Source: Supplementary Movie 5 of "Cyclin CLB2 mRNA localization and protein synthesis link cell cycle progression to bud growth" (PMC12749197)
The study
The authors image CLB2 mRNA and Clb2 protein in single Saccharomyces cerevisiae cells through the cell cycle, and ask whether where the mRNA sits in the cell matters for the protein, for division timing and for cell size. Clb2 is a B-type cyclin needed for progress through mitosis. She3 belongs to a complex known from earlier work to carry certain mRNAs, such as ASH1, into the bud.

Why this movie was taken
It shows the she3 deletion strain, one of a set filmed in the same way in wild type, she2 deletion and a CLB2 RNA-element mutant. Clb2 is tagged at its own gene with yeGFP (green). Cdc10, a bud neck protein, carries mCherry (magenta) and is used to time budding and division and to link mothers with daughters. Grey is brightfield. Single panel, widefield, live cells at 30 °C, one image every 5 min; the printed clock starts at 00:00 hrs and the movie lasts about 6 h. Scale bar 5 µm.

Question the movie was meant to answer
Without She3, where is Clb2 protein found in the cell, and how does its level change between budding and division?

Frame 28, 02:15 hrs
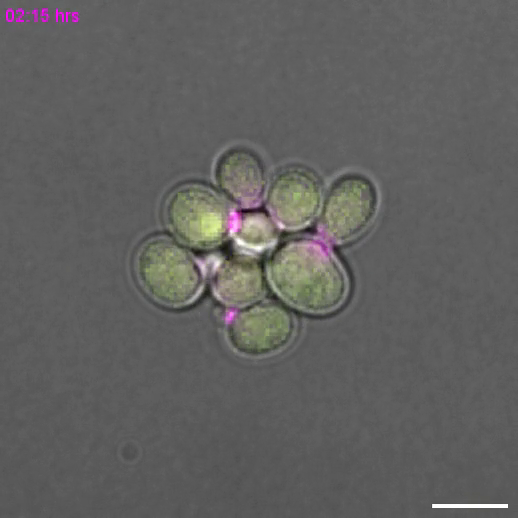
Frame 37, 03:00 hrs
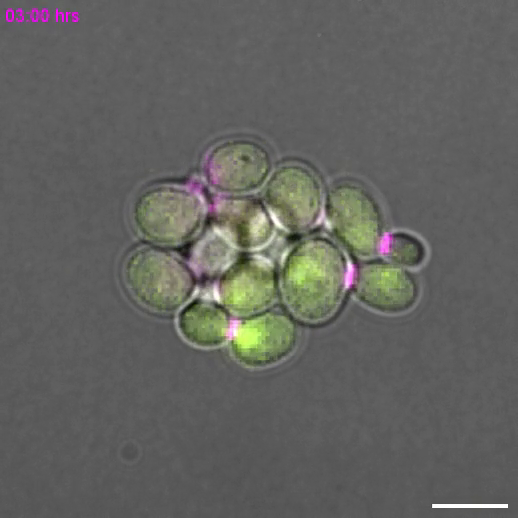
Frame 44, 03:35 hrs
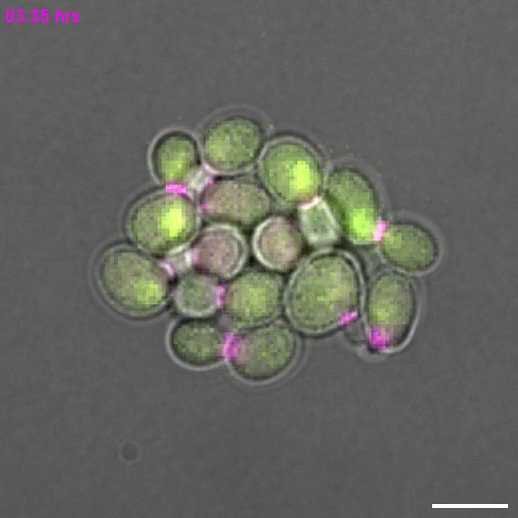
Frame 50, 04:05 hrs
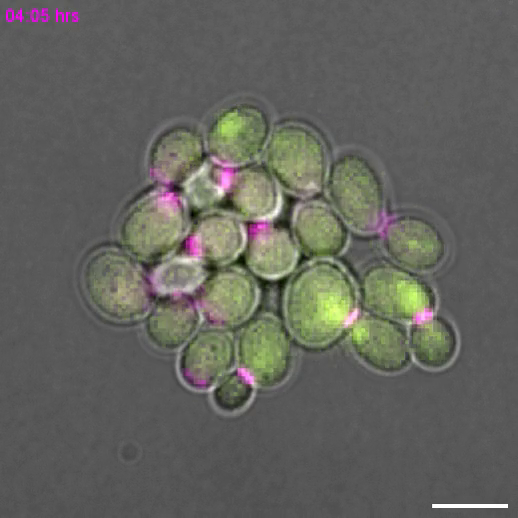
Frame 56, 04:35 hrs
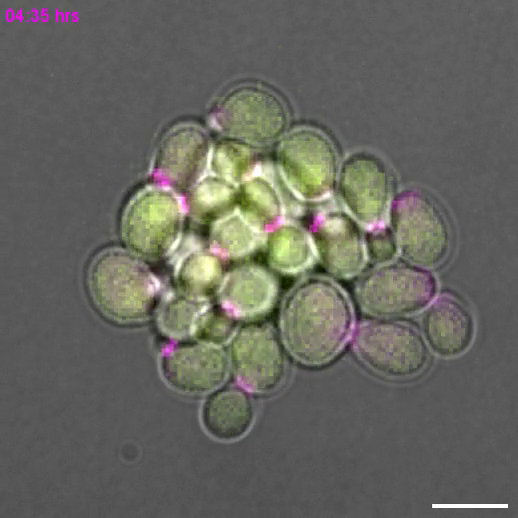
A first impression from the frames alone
Some first-time mothers hold neck-side Clb2 for about half an hour or more before it crosses the neck, while others at the same stage do not. Seen: these three take about 45-60 min from visible bud to Clb2 across the neck. For much of that time a compact Clb2 patch already sits beside the neck. Other first-time mothers of the same strain take about 25-35 min (04:10, 05:10, 05:25). G1 length does not predict the delay: the first small daughter had a long unbudded phase and a slow budded phase, whereas its own daughter had a long unbudded phase and then a budded phase of only about 30 min. Known: the Swe1 morphogenesis checkpoint and the spindle position checkpoint can each hold cells with high Clb2. Inference: losing bud-localised CLB2 mRNA may make G2/M timing less reliable in some cells rather than shifting its average.

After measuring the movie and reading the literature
Some yeast cells wait longer before dividing nucleus
In one film of yeast lacking She3, three of six young mother cells kept a Clb2 patch beside the bud neck for 25-33 minutes before it crossed into the bud, against 8-12 minutes in the other three, but one of ten normal cells stalled at least as long, so the film does not show that losing She3 is the cause.

What could not be tested comes first: there is no spindle marker, no checkpoint mutant, no 3D imaging and only one colony per strain. The link to She3 therefore rests on a comparison of few cells, and that comparison is mixed.

Before a budding yeast cell separates its chromosomes, the nucleus fills with Clb2 and moves to the bud neck; the signal then passes into the bud. The reader noticed that, without She3, some first-time mothers wait at that doorway while others pass quickly. 

The difference is real in this movie. Three of six scored cells, all in focus at the colony edge, waited 28, 25 and 33 min from half-rise on the mother side to half-rise on the bud side; the other three waited 8, 12 and 11 min (views). Fast cells also show a neck-side patch, only more briefly, and one fast cell took about 40 min from bud to crossing rather than the reader's 30.

In wild type, nine of ten cells waited 6-19 min. The tenth, left cell of an unusual large pair, held its patch from frame 36, crossed around frames 43-46 and straddled the neck until about frame 60. Its wait is an eye estimate because automatic timing failed. Leaving it out, the she3 spread is larger (p=0.005 for the wait, p=0.0004 for bud to crossing); counting it at 40 min, the wait no longer differs (p=0.28). Medians do not differ (p=0.37), a check. None of four she2-deletion cells, which should mislocalise the same message, waited longer than 16 min.

The paper supplies larger samples. Its budded-phase histograms for hundreds of cells overlap heavily, means 48.2 min in wild type and 51.3 min in she3 deletion, and single-cell Clb2 traces show stragglers in wild type, she2 and she3. They argue against a large increase in spread, but pool mothers with daughters and do not time this wait.

Nor is the idea new. A 2015 model has bud-localised CLB2 mRNA reducing G2-length noise and equalising mothers' and daughters' budded phases (PMC4429581). What remains new is a set of six waiting times.

I judge ordinary cell-to-cell variation most likely, on top of the small reported delay. A Swe1 or spindle-assembly delay is untested; the spindle position checkpoint fits poorly, since a single compact patch suggests a nucleus before anaphase (inference). Measuring this interval in lineage-tracked daughters of wild type, she2 and she3 would settle whether She3 matters.

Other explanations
(1) Loss of bud-localised CLB2 mRNA makes G2/M timing noisier in first-time mothers, the reader's idea (about 15%). For: modelled in PMC4429581; spread exceeds the nine ordinary wild-type cells. Against: 0 of 4 she2 cells long, 1 of 10 wild-type cells long, pooled histograms overlap. 
(2) A Swe1-dependent delay in some cells (about 10%). For: the authors propose that low Clb2 takes longer to counter Swe1. Against: displayed Clb2 peaks in the slow cells (137-155) are no lower than in ordinary wild type (110-146), checks, though display scaling between movies is unknown. Cdk phosphorylation is not seen here. 
(3) Spindle-assembly or spindle position checkpoint (about 5% together). One compact patch that then crosses fits a pre-anaphase hold better than the spindle position checkpoint, which acts after anaphase (established knowledge); no marker tests either. 
(4) Focus or light artefact (about 5%). Single plane, so a bud nucleus can be missed, and the authors found that GFP imaging every minute slowed growth. Against: sharp edge cells and a smooth plateau.

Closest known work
Nearest opened paper: PMC4429581 (passages). A mathematical model in which bud-localised CLB mRNA reduces fluctuation of G2 length, and whole-cell translation gives longer budded phases in daughters than mothers (71 vs 61 min in glucose; 68/68 with localisation). This is the reader's inference in modelled form; it is theory, not she3 data. 
PMC12749197 (source; passages and figures opened): same strain, mean budded-phase increase of about 3 min with overlapping distributions; does not split out neck-side Clb2 residence. 
PMC6303054 (passages): bud duration as a timer independent of mother volume; context only. 
PMC3004881 and PMC9627454 (search results only; not opened): spindle position checkpoint. 
Left as new: only the neck-side waiting times of six she3 first-time mothers, without established specificity.

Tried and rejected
Automatic timing of the stalled wild-type pair: first version jumped to a neighbouring neck; with manual neck positions the two sides overlapped and gave 12 min, which I discard, so the long wait of that cell is an eye estimate only. If the 12 min were accepted, no measured wild-type cell would be slow, which would favour the reader. 
WT_11 (13 min) was dropped as probably an experienced mother; it lies within the ordinary range. 
RNA-element-mutant intervals are low confidence (weak green). 
Cell D's bud signal peaks low (about 64), so its 8 min is less certain. 
Low Clb2 as the cause of slowness: not supported by displayed peaks, but display scaling is unknown. 
The last search found no measured first-time-mother comparison. The tool budget is used up, so no further test could be run.

